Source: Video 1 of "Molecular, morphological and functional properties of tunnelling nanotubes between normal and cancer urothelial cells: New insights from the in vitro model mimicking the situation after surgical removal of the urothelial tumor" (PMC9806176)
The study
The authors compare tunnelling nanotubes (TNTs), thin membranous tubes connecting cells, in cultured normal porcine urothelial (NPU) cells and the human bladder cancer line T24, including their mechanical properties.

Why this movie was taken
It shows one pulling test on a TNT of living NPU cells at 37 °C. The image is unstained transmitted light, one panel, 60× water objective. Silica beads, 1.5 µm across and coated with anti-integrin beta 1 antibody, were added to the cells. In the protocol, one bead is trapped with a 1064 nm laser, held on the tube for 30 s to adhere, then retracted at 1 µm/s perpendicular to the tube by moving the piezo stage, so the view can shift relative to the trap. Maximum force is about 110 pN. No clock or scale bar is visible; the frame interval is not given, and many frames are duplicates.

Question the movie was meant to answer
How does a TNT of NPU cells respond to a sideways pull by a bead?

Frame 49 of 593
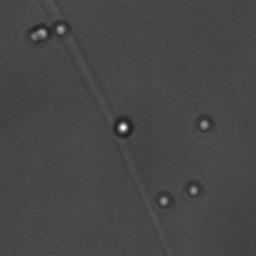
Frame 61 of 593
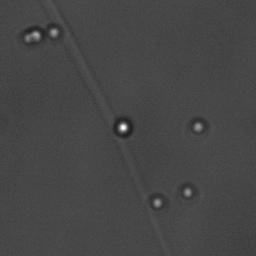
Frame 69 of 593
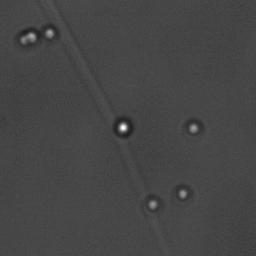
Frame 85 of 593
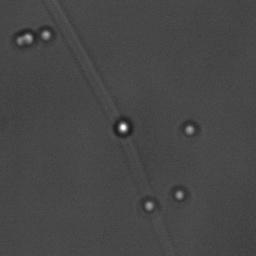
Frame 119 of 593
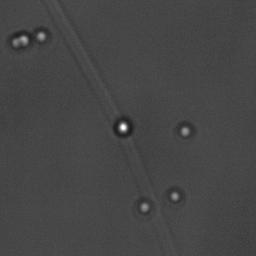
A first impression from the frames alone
The jumps cross the view too fast to be contact slips obeying the same mechanics as the final recoil. Seen: in the two jumps where both arms could be compared (84-85 and 228-229), the visible tube shifts by roughly a third of a micrometre or more within about two frames. The shift is nearly parallel out to the edges of view. After the real release, the disturbance starts at the bead and spreads as a bow, taking a couple of frames to reach the edges and many more to displace them fully. Inference: a displacement made only at the bead should spread in the same gradual way whatever its size. Rough scaling from the final recoil says an edge about 11 µm away should move only about a tenth as far as the contact in two frames. So my 'slip or pivot at the bead' reading is doubtful. Possible explanations are a height change altering the image of the whole tube, movement of an anchor or of a cell beyond the view, or much higher tension (or lower drag) early in the pull than at release. The last would mean the tube softened during the test.

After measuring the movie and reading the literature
Nanotube jumps probably start at the bead
While a bead pulls a thin tube between bladder cells, the tube three times snaps about half a micrometre relative to the bead; at least two of the three snaps seem to start at the bead, and all cross the view faster than the final recoil, possibly because the tube was taut during the snaps and slack after release.

A bead held in a laser trap pulls sideways on a thin tube joining two normal bladder cells. The first reader saw the visible tube shift abruptly three times, noticed that these shifts crossed the view faster than the final recoil, and doubted that they were slips at the bead. No force trace, height scan or second pull of this kind exists here, so the cause can only be inferred.

The speed difference is real in this tube. In 3 of 3 jumps the tube moves 4.6-6 pixels, about 0.4-0.5 µm, nearly equally from the bead out to 7-8 µm, mostly within two frames. After release the tube near the bead moves 13-15 pixels in the first frame and the far part 0-3. A drag-limited string calibrated on the release fits 4 of 4 jump tracks poorly; they need roughly tenfold or more faster spreading.

Do the jumps start at the bead? Clearly in 3 of 6 arm tracks: both arms of the second jump and the upper arm of the third. The first jump is weak on one arm and unresolved on the other. The lower arm of the third conflicts: its far part leads one frame earlier, though stuck beads lie close by. A simulated simultaneous shift gives almost no gradient, so the clear cases are not made by the method. The reader's doubt is thus contradicted for the second jump, mostly for the third, and untested for the first, where the trapped bead itself recoils 0.9 pixel. The bead hardly moves at the other two, which counts against a large in-plane force drop there.

At 3 of 3 jumps the tube's offset from the bead and its defocus width switch together, in a sequence on-axis, beside, on-axis, beside. I infer that it re-seats around the bead, changing height too. The second jump occurs while the stage is still, which a simple slip does not require.

The slow recoil may mean that the yardstick is wrong: the tube is taut while held and slack once released. With water-like drag, an assumption, the release corresponds to about 1 pN and the jumps to several piconewtons or more. The authors already say that the released tube is less tense and stays bent. Bending stiffness may contribute, and gradual softening cannot be tested.

I found no mention of the jumps in the passages, Figure 4 or supplements. The nearest other papers cover elastic nanotubes and actin rotation. The T24 movie pulls a different structure and is no control. This is one tube: mostly ordinary mechanics, and a caution that contacts shift during such pulls.

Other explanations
1. Pure focus artefact: about 4%. For: defocus width changes at 3 of 3 jumps; stuck-bead brightness moves about 2 sd at J1. Against: the stuck bead hardly changes at J2 and J3; centres shift 4-6 px. A real height change probably accompanies the shift, so this alternative of the reader is partly right.
2. Anchor or distant cell moves: about 10%. For: parallel shift; J2 in a hold; J3 lower arm far-first in frame 227; J1 order nearly simultaneous. Against: J2 on both arms and J3 upper are bead-first; stuck beads do not jump.
3. Tube softened gradually during the test: about 15%. For: lower D at release. Untested: no comparable jump after frame 229 (frame 401 gives no coherent step), so gradual softening cannot be told from sudden loss of load.
4. Bending stiffness spreads the jump: about 20% as a contributor. For: no decay of the shift to 7-8 um; the paper links a U-shape to stiffness. Against: arms nearly straight with a sharp bend late in the pull; tension in a ~100 um tube also gives nearly parallel shifts.
5. Active axial twist rolling the tube round the bead: about 5%. For: J2 with stage still; actin shafts rotate (PMC8960877). Against: fast two-way snaps between a few positions look passive. Not tested.

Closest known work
Nearest: PMC9806176 (opened, keyword passages), same movie: slack and bent after release is reported; the jumps, their order and speed are not.
PMC9551289 (opened, passages): HEK293 TNTs deflected by flow and AFM recover elastically, 79 pN/um; cites ~40 pN/um for HeLa TNTs by tweezers. Same: sideways loading. Differs: no contact jumps or propagation timing.
PMC8960877 (opened, passages): a side-attached bead reports axial rotation of a filopodium's actin shaft. Differs: active rotation, not abrupt re-seating under a pull.
PMC10711657 (opened, passages): axial nanotube pulling with actin-driven force peaks; no sideways pull.
Left as new: only the jump-versus-recoil speed comparison in one tube. Bead slip and the drag-limited string are general mechanics (established knowledge). Ten searches of titles and abstracts.

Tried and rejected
My first draft said all three jumps were bead-first on the projection measure alone; a blur-independent estimate, detrending and a simulated simultaneous shift narrowed this to 3 of 6 tracks clear. Duplicate frames: none pixel-identical; resampling cannot be excluded. Frame 401 spike: no coherent step. Trapped-bead brightness as height: rejected, it follows overlap with the tube. Force from bead offset: trap stiffness unknown. Lower-arm bins crossed by stuck beads dropped in a check. Release tracking beyond about 40 px fails. First Video 2 script crashed, replaced.

